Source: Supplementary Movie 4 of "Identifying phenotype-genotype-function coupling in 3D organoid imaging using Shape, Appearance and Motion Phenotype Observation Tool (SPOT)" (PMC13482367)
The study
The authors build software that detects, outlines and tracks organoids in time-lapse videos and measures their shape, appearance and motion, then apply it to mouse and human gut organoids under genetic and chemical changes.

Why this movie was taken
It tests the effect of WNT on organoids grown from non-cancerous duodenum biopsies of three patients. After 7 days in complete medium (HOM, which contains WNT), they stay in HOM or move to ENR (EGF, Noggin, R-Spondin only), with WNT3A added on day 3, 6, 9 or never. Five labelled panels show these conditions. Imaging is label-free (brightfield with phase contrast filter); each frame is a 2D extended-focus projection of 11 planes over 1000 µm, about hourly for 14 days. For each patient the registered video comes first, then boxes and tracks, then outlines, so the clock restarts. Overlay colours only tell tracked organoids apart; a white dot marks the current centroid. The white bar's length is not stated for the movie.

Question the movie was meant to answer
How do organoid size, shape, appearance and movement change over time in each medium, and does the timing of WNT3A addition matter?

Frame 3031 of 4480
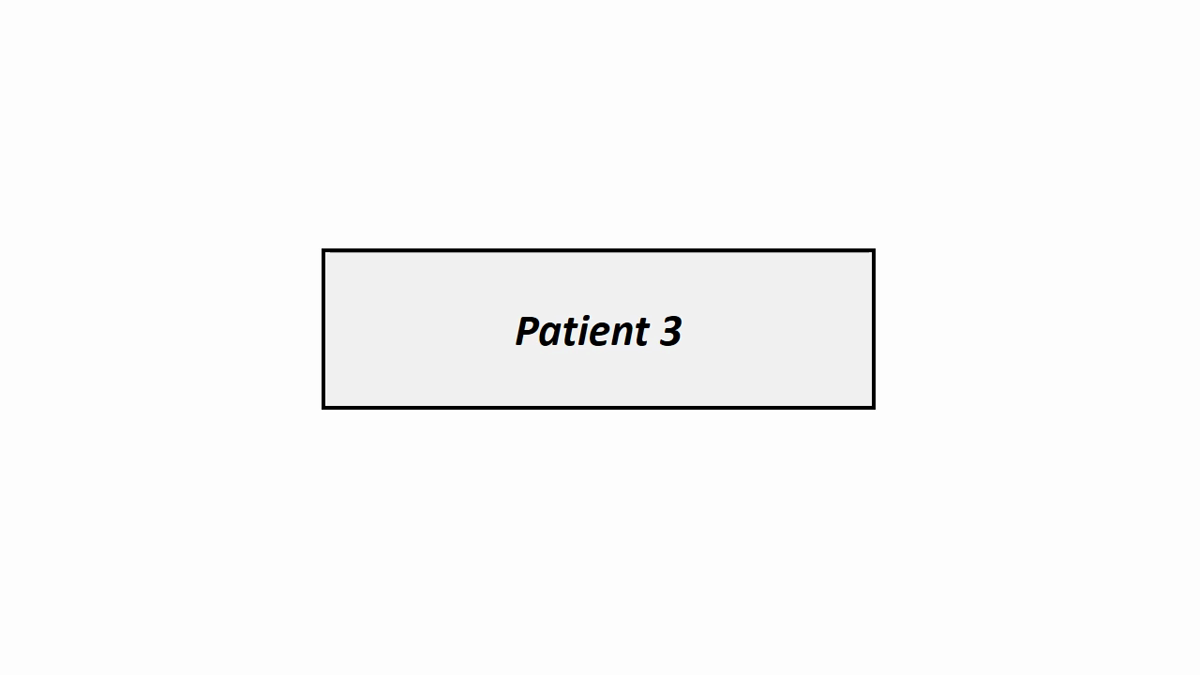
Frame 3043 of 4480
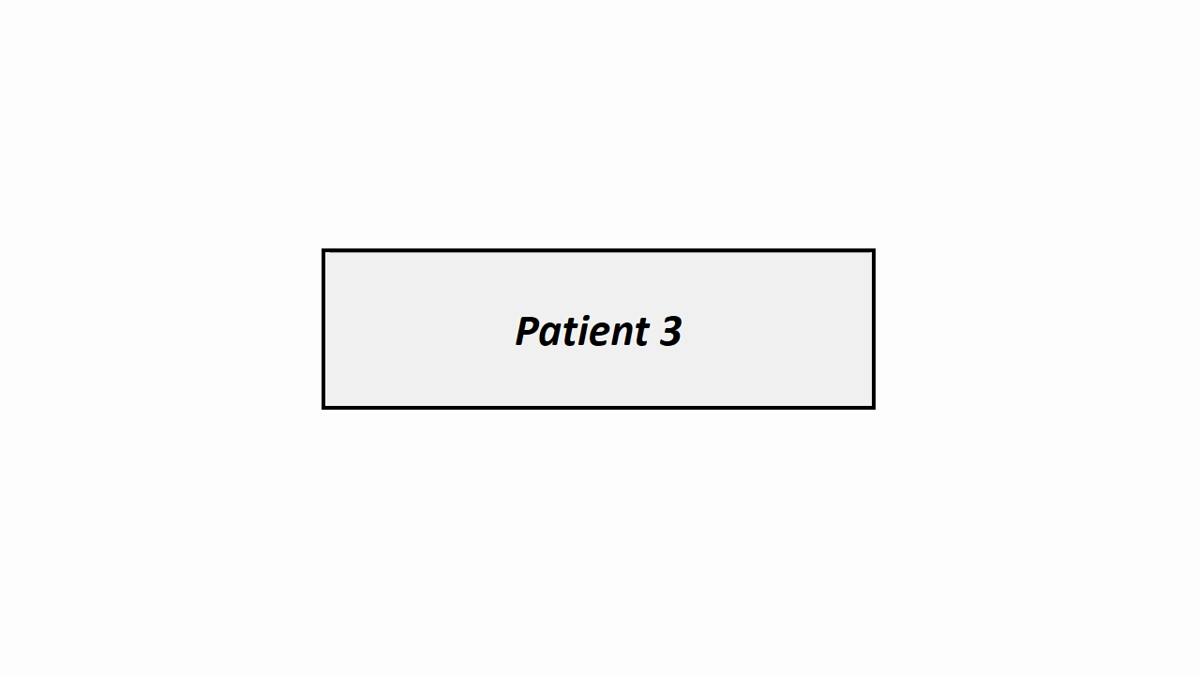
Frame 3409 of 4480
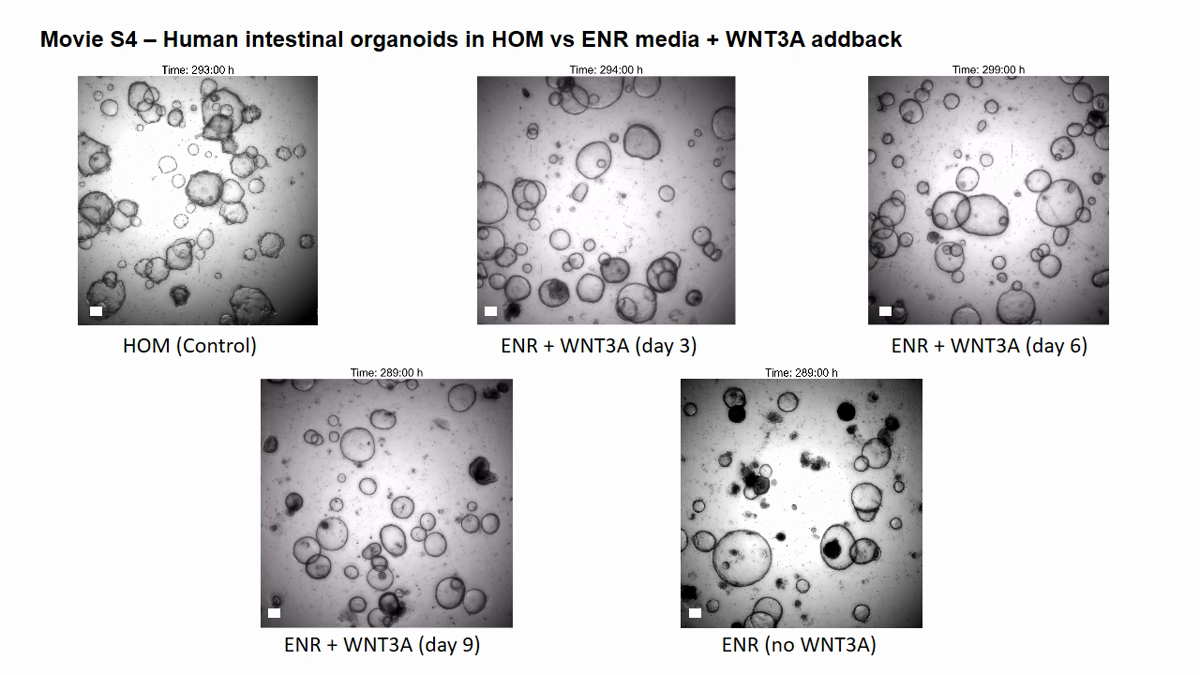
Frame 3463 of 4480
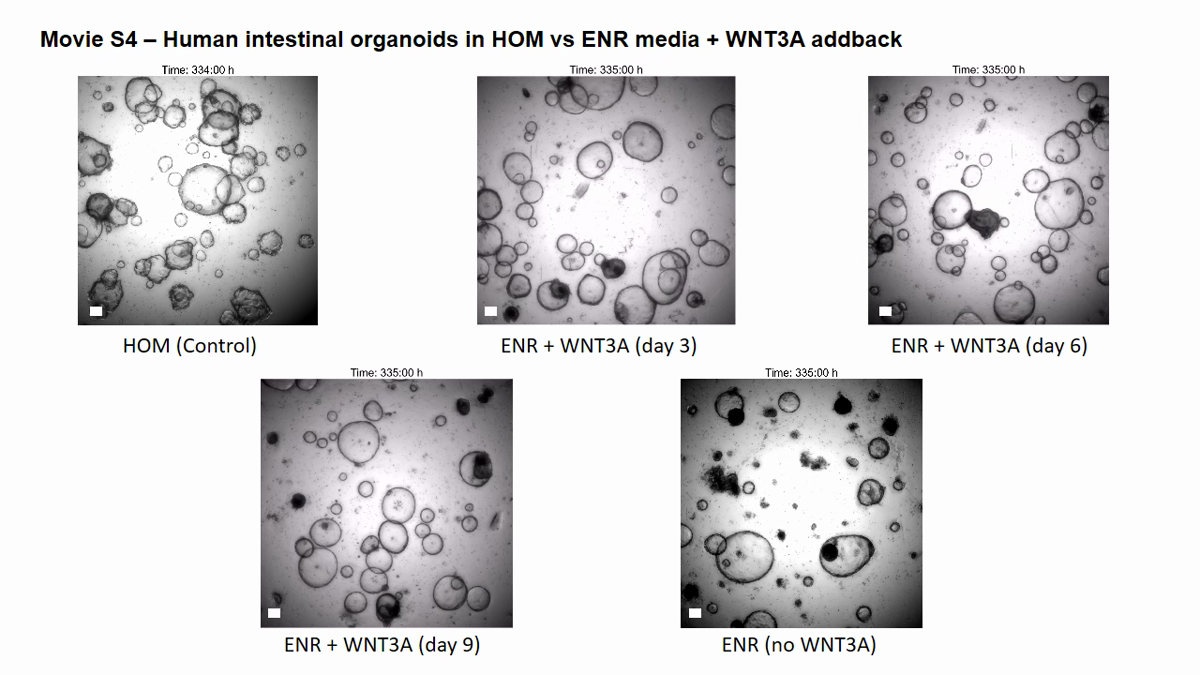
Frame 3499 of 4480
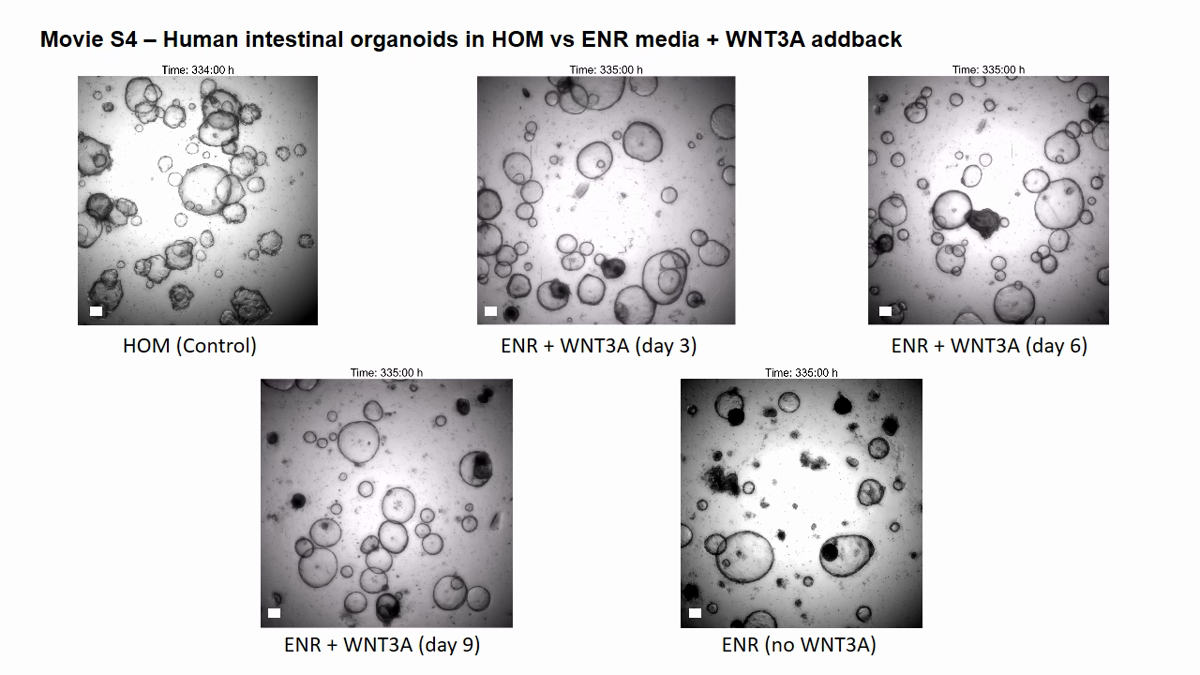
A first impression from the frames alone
A WNT-deprived cyst deflates and refills at fairly regular intervals. Seen: this cyst shrinks and darkens near 246, 276 and 312 h, with a slighter dip near 330 h. It returns to a wide, clear sphere within roughly half a day each time, and the deep dips are 30-36 h apart. Known: in other organoids, secretion raises lumen pressure until the layer ruptures and reseals. Inference: after more than 10 days without added WNT the cells can still seal and pump, so barrier and secretory competence outlast the WNT supply. The interval may reflect secretion rate against wall strength. Three deep dips are too few to establish a true period, and hourly frames cannot show the rupture itself.

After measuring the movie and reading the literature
Gut cysts repeatedly deflate and refill, irregularly
A hollow human gut organoid grown without added WNT repeatedly loses much of its volume and swells again, but the apparent 30-hour rhythm weakens when more time points are used, and a few organoids examined in WNT-containing medium do the same.

Two limits come first. Nothing here shows how the fluid leaves: no tracer, inhibitor or feeding log is available. And the one test of shared timing was marginally positive: mean correlation of radius changes among eight cysts is 0.12, just above a shuffled range of -0.08 to 0.11.

Epithelial cysts pump fluid inward, and a wall that leaks or tears lets it out. The large clear cyst in Patient 3's ENR panel loses most of its volume and swells again three times. The movie replays one recording three times, and the kept frames fall at different hours, so fitting all three gives about 60 distinct hours; repeated hours agree within 0.6 px. Radius falls from 25.3 to 14.1 px by 245 h, from 25.2 to 17.5 px by 276 h, and from 25.0 to 17.6 px by 312 h, each time regained in 13-17 h. As spheres, that is 65-83% of the volume (inferred). Panel brightness is steady.

The rhythm is not secure. The three deepest dips are 31 and 36 h apart, as first reported. Counting dips of at least 10%, there are eight, 8 to 26 h apart, with a coefficient of variation of 0.39.

Nor does it require WNT loss. Repeated minima of at least 20% occur in 6 of 8 hand-picked cysts, including one in HOM (eight minima, against four in the target) and two given WNT3A on day 3. One DMSO-treated cyst in Movie 1 collapses and refills. Two of eight did not clearly cycle, and some neighbour fits failed, so rates between media cannot be compared. That this cyst still seals and secretes more than ten days after WNT removal is inferred; R-spondin was supplied and cell-made WNT was not tested. The first dip takes about 12 h, so slow leakage or reabsorption is as open as rupture. Feeding may trigger some dips.

The passages read of the paper, Methods, supplement and reviews do not describe this, and Fig. 5 shows stills and daily means. The Supplementary Fig. 5 images remain unopened. The nearest paper opened, PMC7903752, reports organoids that inflate, collapse and expand again and models it as rupture, in other tissues and with shorter events.

My verdict: a genuine, well-measured example of ordinary cyst hydraulics, with an overstated rhythm and no shown link to WNT. Its use is as a caution: size and darkness at one time point may reflect a passing deflation.

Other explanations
1. Medium change or handling sets off some dips: about 15%. For: Methods state regular medium change needing several imaging sessions; the synchrony test is just above its null; the clock advances more than usual around 253-268 h and 289-298 h, near the 268 h dip and the 289-290 h drop. Against: at most 4 of 8 cysts drop in any step, and the target's dips do not follow one schedule. Feeding times are not given and panel clocks differ by a few hours, so this test is weak.
2. Active contraction or fluid reabsorption rather than leak or rupture: about 10%, untested without a tracer. The 12 h dip fits; the 2 h dip fits less well.
3. A true 30-36 h clock for deep dips only: about 5%. For: 31 and 36 h. Against: two intervals, and added dips once thresholds are relaxed.
4. A behaviour caused by WNT loss: under 5%. Against: HOM and day-3 cysts and one DMSO cyst. An effect of WNT on rate was not tested.
5. Focus, illumination or projection artefact: under 3%.

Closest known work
PMC7903752 (opened at passages) is the nearest: mouse pancreas and human cholangiocarcinoma organoids that inflate, suddenly collapse and expand again ('size oscillation'), modelled as pressure-driven rupture. Same: repeated collapse and re-expansion of a closed cyst. Differs: tissue; oscillations of 30 min to 2 h; no WNT withdrawal. Left as new: only the case (human duodenum, late ENR culture, 13-17 h refill).
PMC11541879 (opened at passages): mouse small intestinal organoids; no collapse cycles in the passages returned.
Abstracts only: PMC12807866 (permeability lowers lumen pressure, pancreatic organoids); PMC8664257 (Hydra inflation-deflation cycles act on Wnt3, the opposite causal direction); PMC10937908 (intestinal organoid size as a CFTR secretion readout).
From memory, searched for and not found: human gastric spheroid rupture (Sebrell 2018), mouse intestinal inflation-collapse (Tallapragada 2021). If they say what I recall, they are closer still.

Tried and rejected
Regular 30-36 h rhythm: not upheld once the replays were interleaved, though the two deepest intervals are similar. WNT loss as a necessary condition: rejected from 1 HOM, 2 day-3 and 1 DMSO cysts; an effect on rate could not be tested. Illumination or focus artefact: rejected. Shared trigger: not rejected; the test was marginally positive. Neighbour counts are approximate: some day-3 lower fits locked onto overlay boxes (eq. frames 3353, 3361) and day-9 upper jumped early. Only target, HOM centre and day-3 lower fits were checked by montage. First clock crops missed the timestamp.

